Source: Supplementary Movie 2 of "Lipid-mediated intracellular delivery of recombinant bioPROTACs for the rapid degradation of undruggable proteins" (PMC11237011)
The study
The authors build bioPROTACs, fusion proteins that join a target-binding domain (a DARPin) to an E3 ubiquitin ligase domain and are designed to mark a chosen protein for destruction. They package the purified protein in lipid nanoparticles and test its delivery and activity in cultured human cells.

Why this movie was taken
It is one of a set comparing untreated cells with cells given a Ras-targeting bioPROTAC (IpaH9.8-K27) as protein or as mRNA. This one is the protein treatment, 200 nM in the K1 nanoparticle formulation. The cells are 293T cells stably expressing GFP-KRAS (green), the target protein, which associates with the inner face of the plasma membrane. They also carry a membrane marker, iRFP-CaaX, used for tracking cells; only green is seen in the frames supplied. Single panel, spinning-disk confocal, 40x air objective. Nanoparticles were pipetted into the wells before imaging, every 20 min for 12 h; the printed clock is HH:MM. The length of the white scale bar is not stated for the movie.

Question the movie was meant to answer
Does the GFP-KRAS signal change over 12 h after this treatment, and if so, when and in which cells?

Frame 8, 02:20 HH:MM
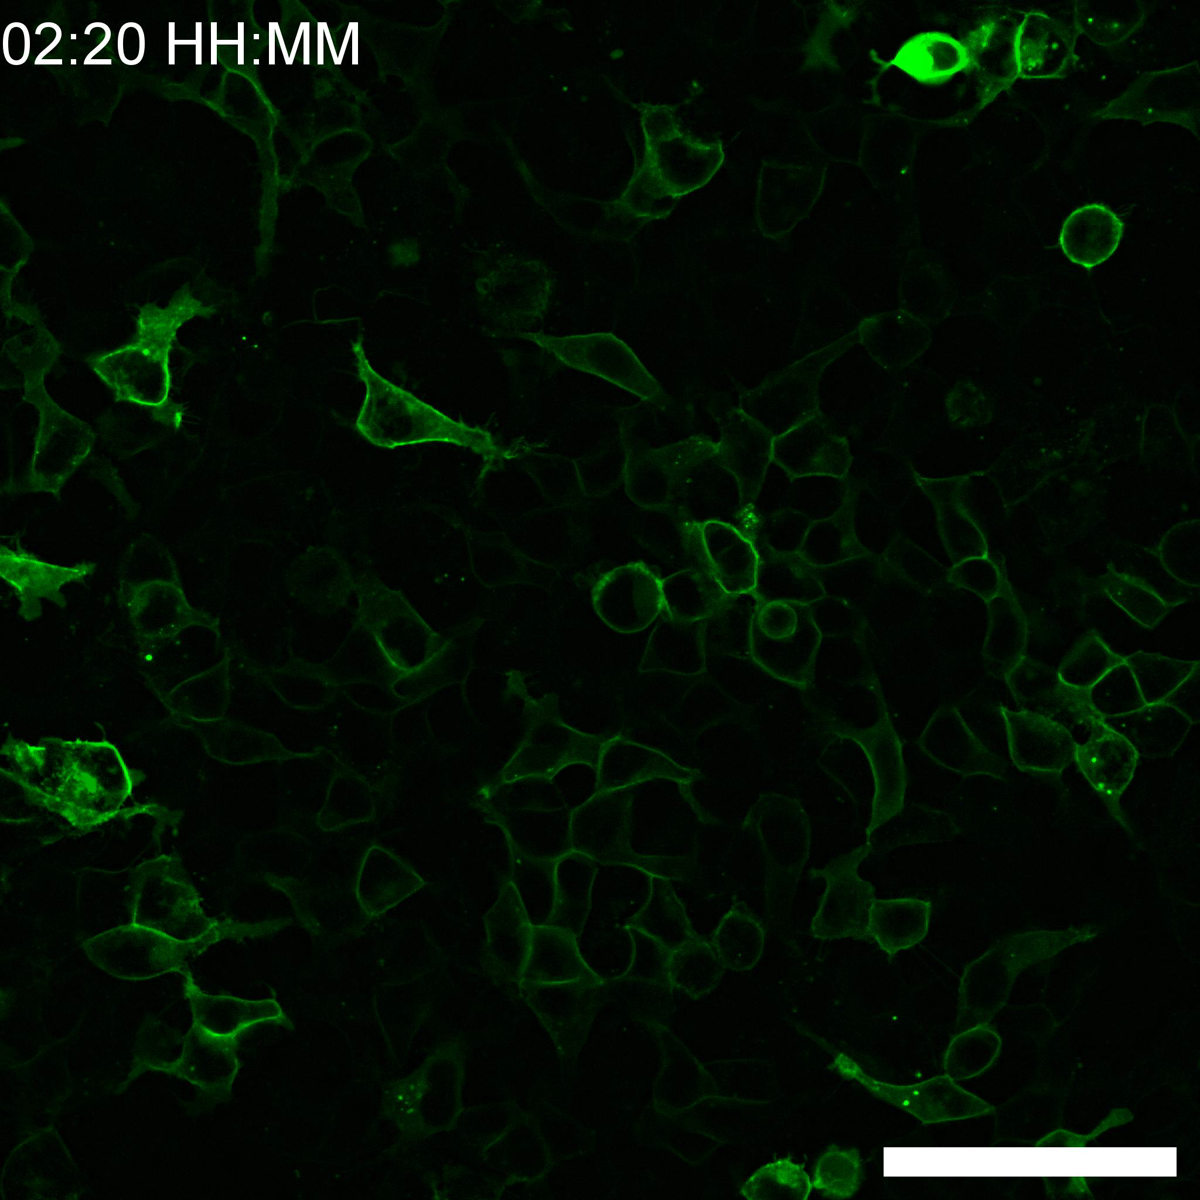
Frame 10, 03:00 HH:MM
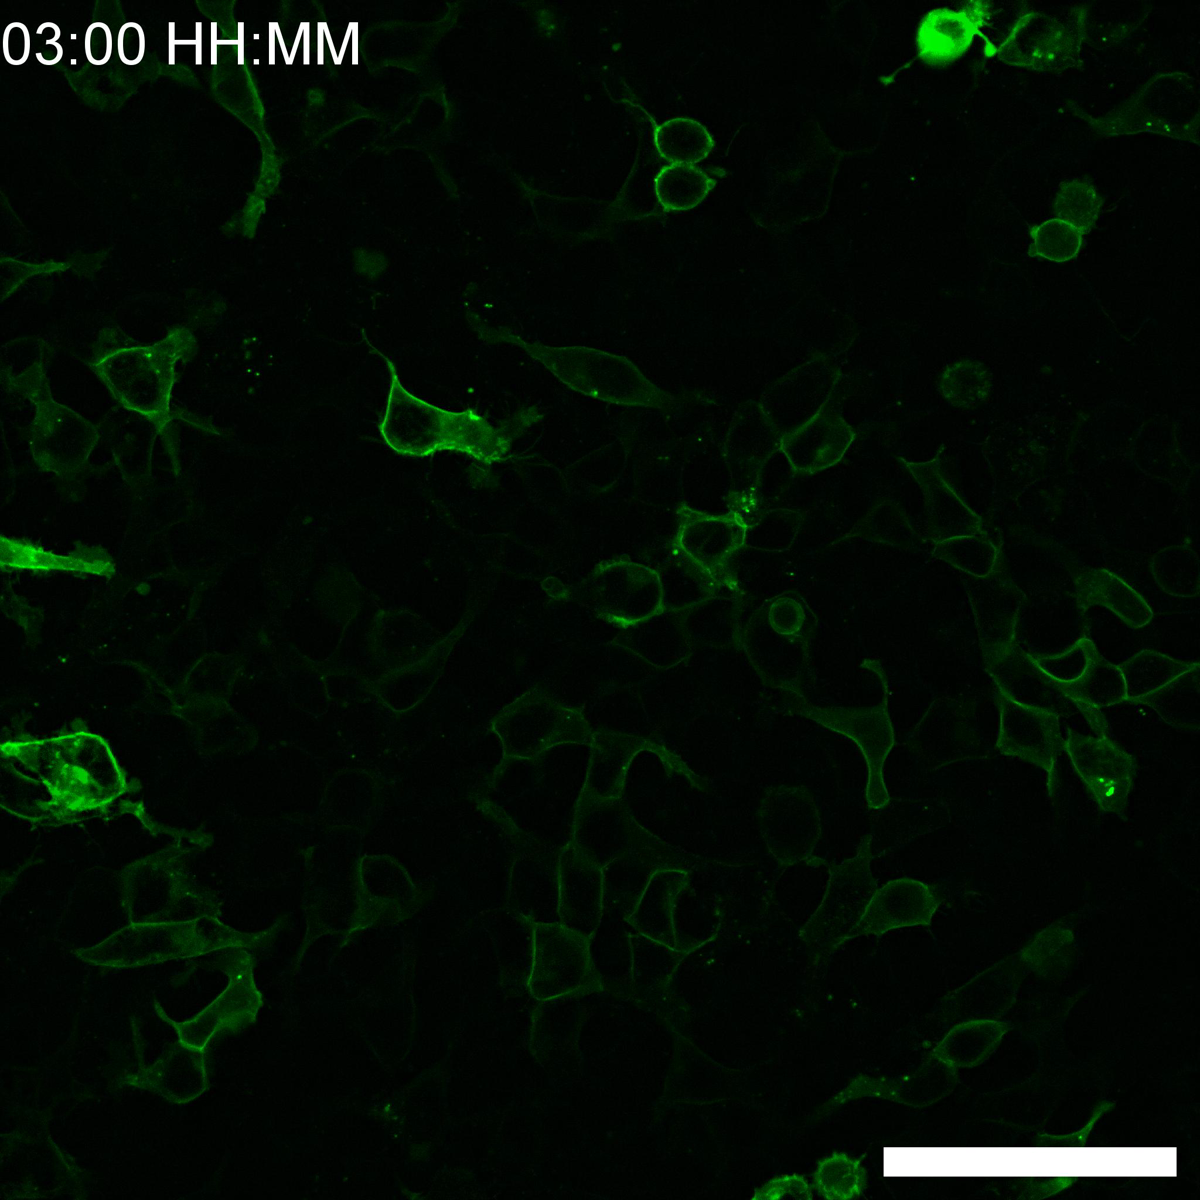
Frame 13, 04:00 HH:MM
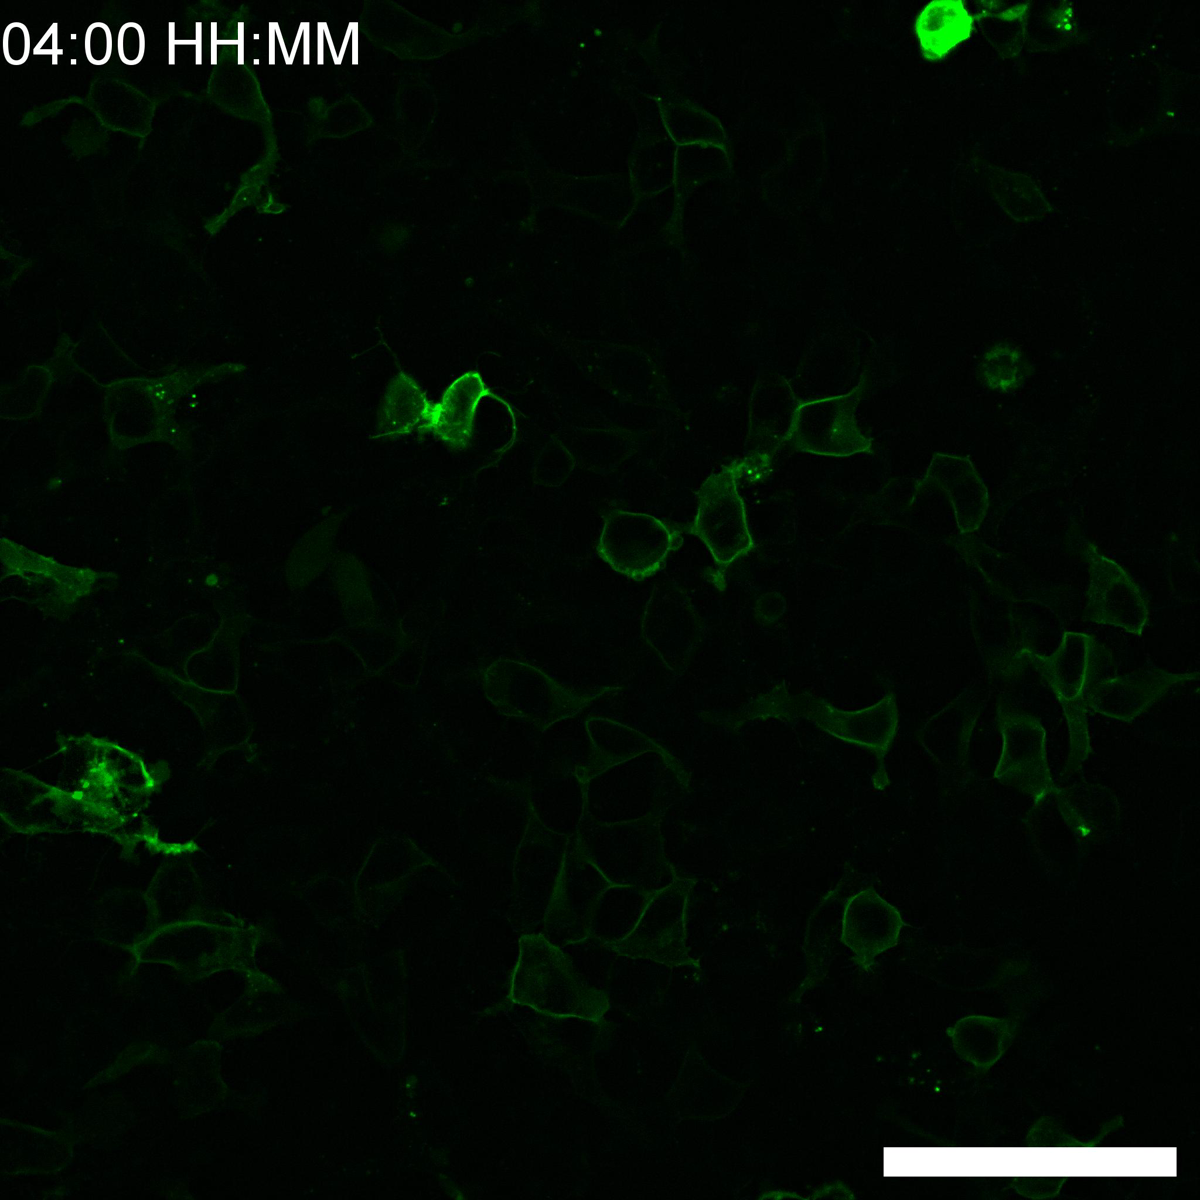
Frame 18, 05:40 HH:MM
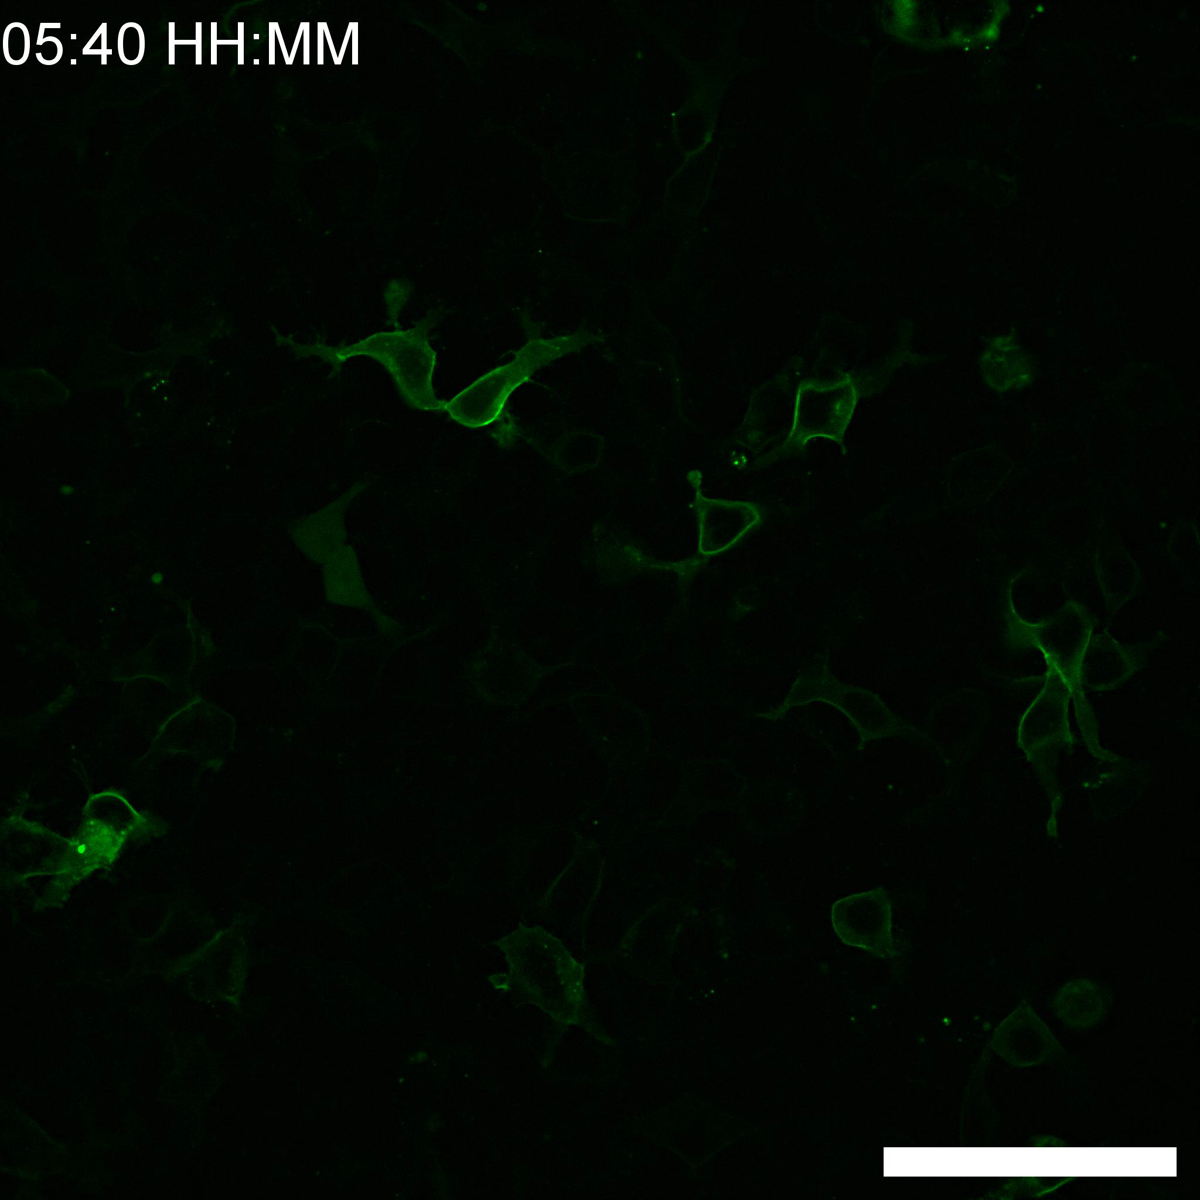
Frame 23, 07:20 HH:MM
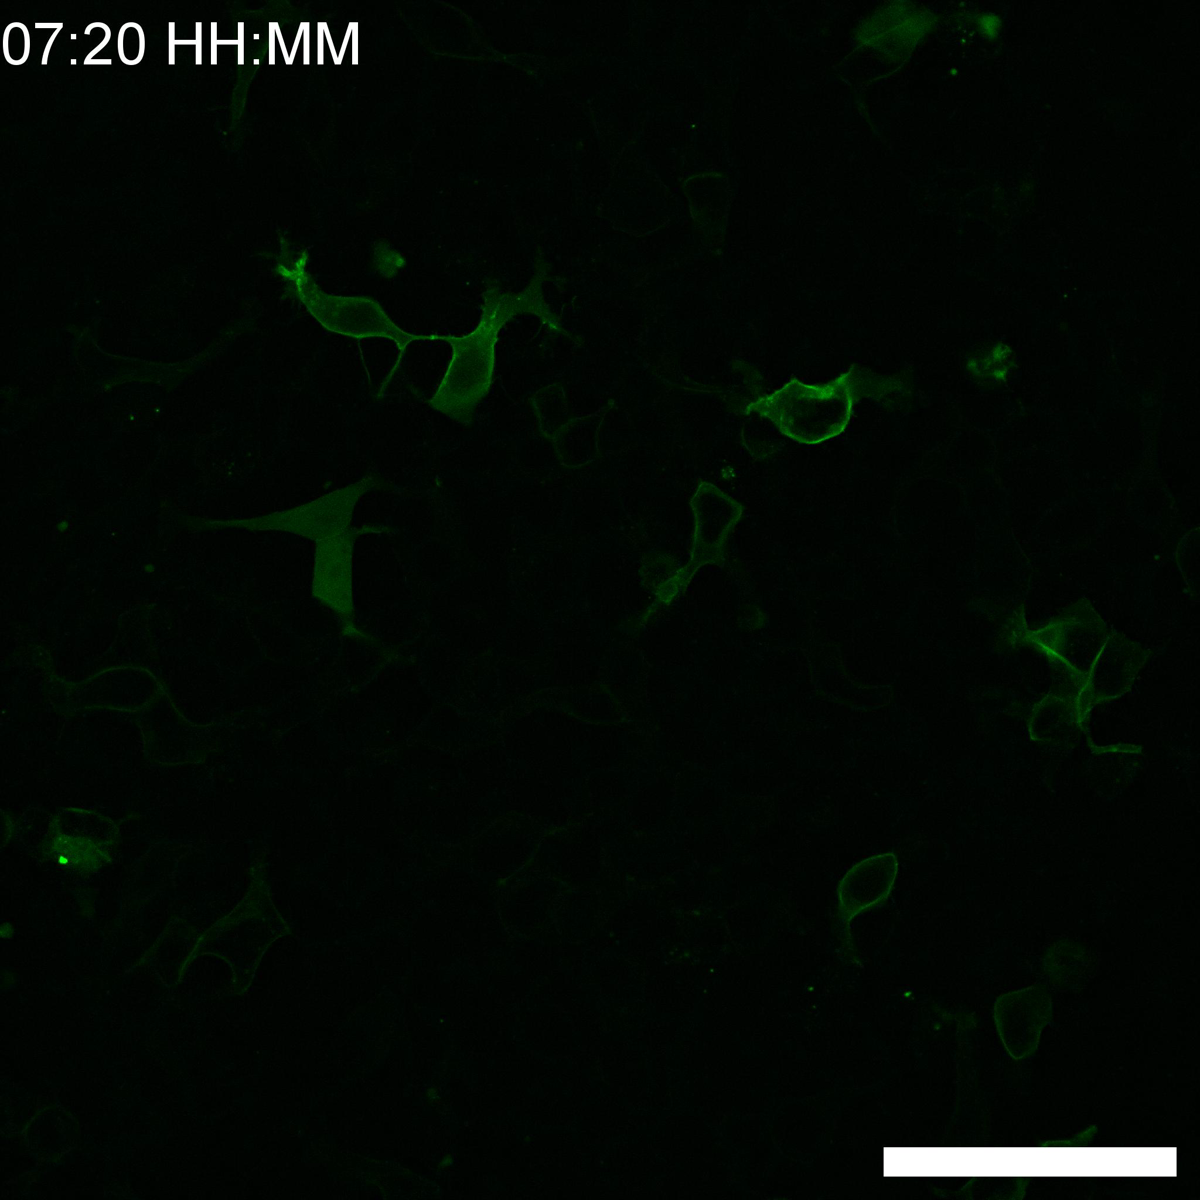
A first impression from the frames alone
Two cells gain even, rimless GFP that includes the nuclear area while neighbours lose membrane KRAS. Seen in frames: two cells in an area whose outlines have nearly vanished appear as weak haze at about 03:00-04:00. They brighten several-fold by about 07:20, with even fill and no clear dark nucleus or rim. Established knowledge: GFP-KRAS needs farnesylation and its membrane-binding tail to sit at the plasma membrane, whereas free GFP enters the nucleus. Inference: these cells may make or release a GFP species that the Ras-binding ligase cannot remove, such as GFP clipped from KRAS, a truncated transgene product or a bioPROTAC-cleared fusion that leaves a GFP fragment. Unlipidated KRAS is less likely to escape a cytosolic ligase. A partly processed degradation product would be new for this system. A pre-existing transgene variant, revealed as neighbours dim or as the cells settle into focus, is the plainest alternative.

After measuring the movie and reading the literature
Green KRAS signal returns off-membrane, then at membrane
In one cell that lost nearly all its membrane-bound green KRAS and divided, green signal came back in both daughters evenly through cytoplasm and nucleus for about four hours, and only then appeared at the cell edge while it faded from the nucleus; this was seen in one family of cells and its cause is untested.

The tests that would settle the cause could not be run: GFP size, lipidation, degrader level per cell, z-stacks, and binder-only or ligase-dead movies. What follows is one lineage, two sister cells, in one of three movies.

GFP-KRAS normally outlines these cells because its lipidated tail holds it at the plasma membrane. In this treated well most outlines vanish by about 5 h. The flagged pair has a more informative history than first described. Its precursor was an ordinary cell with a bright rim and dark nucleus. The rim weakened in the second hour, the cell rounded up at 02:20 with little membrane signal left, and two dim cells flanked that position at 03:00. Four other divisions inspected kept their rims, so division alone does not do this.

The daughters then brightened about fourfold between 03:20 and 07:40 while the field dimmed. Nucleus and cytoplasm were about equally bright (0.84-1.19), with a dark nucleolus showing that the section passed through the nucleus, and the boundary between the sisters was barely visible.

From about 07:40 the pattern reversed, unevenly. The boundary rose to as much as three times the flanking interior, and nucleoplasm fell from 46 to 26 units. Faint outlines in the rest of the field stopped falling at about the same time and then rose. The first reader did not see this. It argues against a fixed transgene variant, and against stable clipped GFP as the whole account, although cell shape could explain part of the nuclear fall.

The source paper gives a lead. Binder without ligase filled the cytoplasm with GFP-KRAS by 8-12 h, with total above membrane GFP; the text describes only stabilization. A ligase-dead mutant also raised Ras, and the active ligase ubiquitinates itself. My preferred reading, about 45%, is KRAS bound or otherwise kept off the membrane but no longer efficiently destroyed. Two results count against it: binder-only nuclei are mostly dark, and the pair brightens while neighbours are still clearing. A short-lived GFP fragment (25%) or unlipidated KRAS (15%) fits the nuclear fill better.

The detector found no match in the mRNA movie and only brief false hits in the untreated one, but it misses dim cells. The published curves average 400-500 cells, so one such cell would not show.

Deciding test: sort nucleus-filled cells and blot for GFP. A band at full fusion size supports retained KRAS; one near 27 kDa supports clipping. Matching binder-only and ligase-dead movies with iRFP-CaaX and z-stacks would test whether the degrader is the cause.

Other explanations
1. GFP fragment left by partial proteolysis (first reader's idea), about 25%. For: nuclear fill, and a rise while membrane KRAS is absent and neighbours are still clearing. Against: stable 27 kDa GFP should persist in the nucleus, yet nucleoplasm falls from 46 to 26 as the rim returns, though change in cell shape could explain part of that. No GFP blot was found in the figures opened.
2. Impaired prenylation or membrane targeting of new KRAS in this lineage without binder involvement, about 15%. For: statins hold GFP-K-Ras off the membrane; unlipidated GFP-KRAS (about 48 kDa) is small enough to suit nuclear fill. Against division itself as the cause: 4 of 4 other divisions inspected keep rims.
3. Pre-existing truncated transgene revealed by dimming, about 5%. Against: rimmed precursor with dark nucleus, and a rim regained. A minor variant hidden under the bright rim is not excluded.
4. Focus, flattening or display, about 5%. Against: visible nucleolus, sharp edges, falling field mean. Flattening may exaggerate evenness.
5. Other, including new GFP from the s11 tag, about 5%. s11 needs GFP(1-10), which is a separate cell line.

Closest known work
Nearest: PMC11237011 (source; opened in passages, with Fig. 6 and Supplementary Figs 9, 10, 13). Binder-only K27 gives cytoplasmic accumulation of GFP-KRAS: same target and binder, but no ligase, no clear nuclear fill, no return to the membrane.
PMC7505679 (opened, passages): VHL-monobody degrader of GFP-K-RAS gives cleared and intact cells; monobody alone slightly raises ER/perinuclear GFP-K-RAS, and it cites K-RAS displacement from the membrane by that monobody. Fixed cells, no time course.
PMC5738693 (opened, passages): statins block GFP-K-Ras delivery to the membrane, isoprenoids rescue it. Different cause.
PMC5519984 (opened, passages): K27 blocks RAS exchange; no passage found on moving RAS off the membrane.
PMC6565726, PMC7319959, PMC8842248: abstract openings only.
Left as new: the single-lineage sequence of clearance, nucleus-inclusive refill and return to the membrane.

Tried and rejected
Display rescaling: field mean falling. Out-of-focus haze: nucleolus resolved. Pre-existing rimless clone: precursor rimmed. General effect of division: 4 other divisions keep rims; a fifth candidate at the lower edge was not a clear division and is not counted. Whole-mask edge/core ratio: rejected because threshold blur and thin processes lower it; replaced by boundary contrast. First detector run gave no output; rerun at half size. Faint filled-looking cell in the mRNA movie near x 993, y 955: fading, darker nucleus, not brightening.
Measurements against my reading: nucleus as bright as cytoplasm, unlike the binder-only figure; rise begins while the field is still clearing; frame 28 nucleus still filled after the rim begins; 0 of 2 other movies; 1 of 5 divisions.

